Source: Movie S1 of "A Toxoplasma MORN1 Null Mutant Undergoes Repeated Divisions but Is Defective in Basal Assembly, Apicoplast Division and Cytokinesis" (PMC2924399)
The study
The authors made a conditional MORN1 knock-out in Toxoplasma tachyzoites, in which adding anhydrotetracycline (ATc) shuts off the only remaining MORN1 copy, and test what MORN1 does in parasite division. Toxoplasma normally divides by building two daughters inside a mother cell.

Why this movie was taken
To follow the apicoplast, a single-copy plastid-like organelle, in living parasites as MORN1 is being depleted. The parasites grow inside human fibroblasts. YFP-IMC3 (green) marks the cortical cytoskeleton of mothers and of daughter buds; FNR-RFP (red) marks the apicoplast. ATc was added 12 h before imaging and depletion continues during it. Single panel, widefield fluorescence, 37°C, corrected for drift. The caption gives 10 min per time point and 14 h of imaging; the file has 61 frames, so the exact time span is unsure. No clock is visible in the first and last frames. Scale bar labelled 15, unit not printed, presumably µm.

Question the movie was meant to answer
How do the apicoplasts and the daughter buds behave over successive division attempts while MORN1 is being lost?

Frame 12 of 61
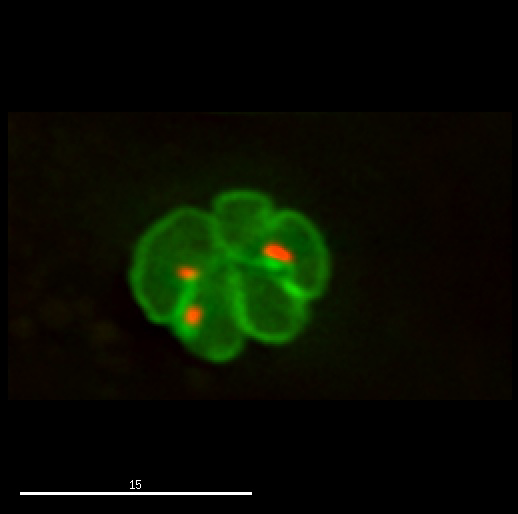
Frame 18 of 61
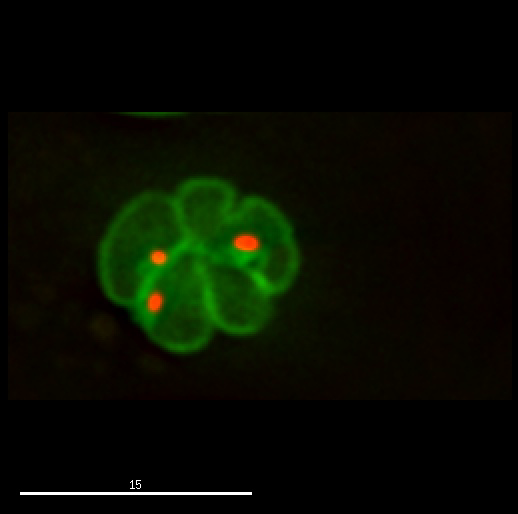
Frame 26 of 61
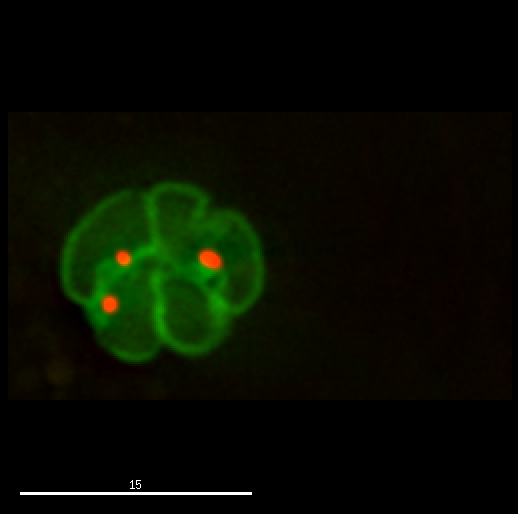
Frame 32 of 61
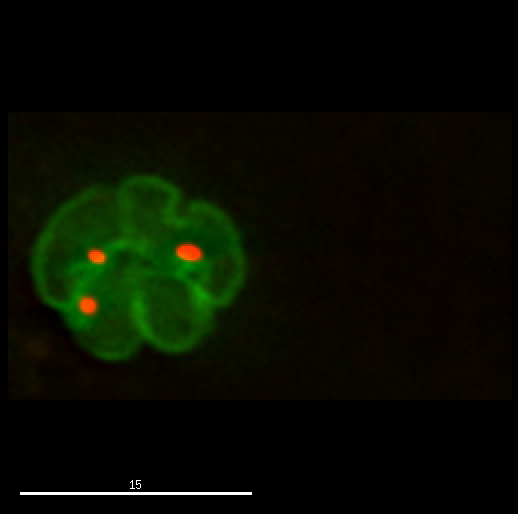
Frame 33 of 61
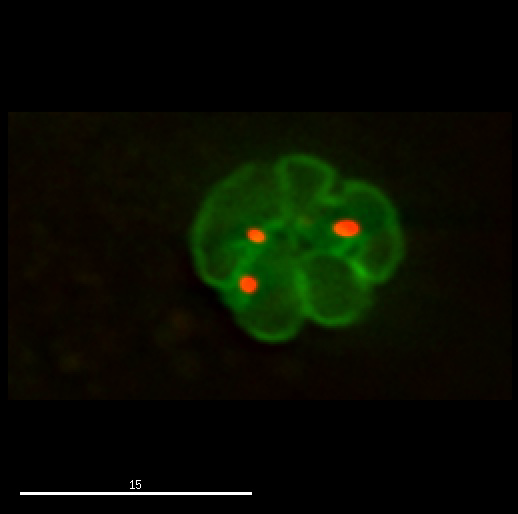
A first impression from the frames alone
A plastid-free third lobe keeps a cortical IMC3 outline for hours. Seen: the two right-hand cups in frames 6-8 have closed ends pointing away from this region. From frames 9-12 a third rounded lobe is set off there, outlined by IMC3, with an open interior toward the plastid-bearing lobe, and it persists to frame 61. Established: mother scaffold is normally dismantled or recycled as daughters emerge and take over the surface. Inference: this may be the mother's basal half retaining its old cortex, meaning turnover of the mother scaffold is incomplete when basal closure fails. An extra bud is the alternative.

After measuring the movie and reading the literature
A failed division leaves a plastid-free third lobe
In one of two parasites watched failing to pinch apart their daughters, the mother's rear end became a lasting third lobe without a plastid, but its skeleton quickly turned as bright as the daughters', so the movie does not show that it is left-over mother skeleton.

First, what is missing: nothing here reports protein age, nuclei or apical complexes, there is no untreated movie, and the imaging is one plane. The claim rests on 1 of 2 mothers in one division round.

In Toxoplasma two daughters form inside a mother whose scaffold is then dismantled from apical to basal end. The first reader asked whether the right-hand parasite kept part of that scaffold as a third lobe.

The lobe is real. In frames 3-8 the right mother holds two visible cups pointing away from a bud-free basal half. At frame 9 the mother's apical cortex is gone (17, from 38-61). From frame 10 a notch sets off the basal half as a rounded lobe, which remains in the in-focus frames inspected to 61, without a plastid. It is not plainly open at first: a partition towards the plastid lobe fades between frames 14 and 32.

The age of its cortex is undecided. Along 11 rays the mother's basal cortex measured 67-88 in frames 1-8 and the lobe 105-121 in frames 10-14, the daughters' range, while whole-field light and sharpness stayed level. Lobe and daughters then dimmed together. Unchanged retention of old scaffold does not predict that; daughter scaffold or recycled mother material spreading over leftover basal cytoplasm does. Recycling of maternal IMC after emergence is known (PMC4134349). Against this reading, the left mother's basal arc also brightened (79, 90, 120 in frames 8-10) yet ended as a smooth daughter outline, the lobe was back to 86 at frame 16, cortex excess over interior overlaps before and after, and compaction of the old sheet was not tested. So brightening is not special to the lobe, and why only one mother kept it is unknown.

A third bud outside the plane also remains possible. In Figure 6A at 11:50 I count about five bud profiles on the right and four on the left; the lobe itself is bud-free.

The source shows the lobe in Figure 6A without remark in the passages read, and argues that the mother is completely disassembled. MORN1 or BCC4 loss is known to leave wide, conjoined bases. The result is one asymmetric instance of that known failure; it neither shows nor refutes incomplete turnover of mother scaffold.

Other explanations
1. Retained old basal scaffold (first reader), about 22%. For: outline continuous in position through frames 8-10; disassembly normally runs apical to basal; compaction could brighten it. Against: unchanged retention would leave it at 67-88, not 105-121; the paper argues for complete disassembly using EM, GAP45 and hsp20.
2. Third daughter bud outside the focal plane, about 18%. For: daughter-like brightness; about five bud profiles on the right against four on the left in Figure 6A at 11:50, two flanking the plastid at the lobe's mouth; two nuclei would predict four. Against: no third cup in frames 3-8; no bud inside the lobe at 11:40 or 11:50; two of the five profiles may be one bud.
3. Optical artefact or overlap from the left parasite, about 5%. Against: a wall separates it from the left parasite, it persists and returns after defocus.

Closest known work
Nearest: PMC2924399 (source, passages read): same cell in Figure 6A; conjoined, unconstricted daughters. Left as new: only that 1 of 2 mothers kept its basal half as a separate lobe for hours, with cortex brightening to daughter level.
PMC4134349 (passages read): maternal IMC (GAP40) leaves the residual body and is recycled into daughters; normal cells, other marker, no lasting lobe.
PMC2816694 (passages read): MORN1 knockout with wide irregular posterior ends, failed cytokinesis in 21-38% of vacuoles, rebudding; no live tracking of the basal region in passages read.
PMC9360017 (passages read): MORN1 or BCC4 loss gives wide daughter bases and double-headed parasites; no third lobe in passages read.
PMC11377541 (passages read): DCS1/PP2A loss blocks abscission; different cause.
PMC5646244 and PMC5698556: abstract openings only; IMC3 enrichment in daughters, and altered tachyzoite division mode.

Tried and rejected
Dark lobe tips as a sign of apical organelles: every lobe, including the third, darkens near its tip late on, so thickness explains it as well. Nuclei as shadows in green: not readable. Bud counting in Figure 6A: suggestive of an extra bud but ambiguous at printed resolution. Automatic outline colouring failed at frames 10-11. Arc length for compaction: the sampled sectors do not bound the whole sheet, so it is no test. My earlier statement that the left arc brightened less was not upheld at frame 10 by the 11-ray measure. Plastid registration leaves 1-11 px error, so late values are approximate.

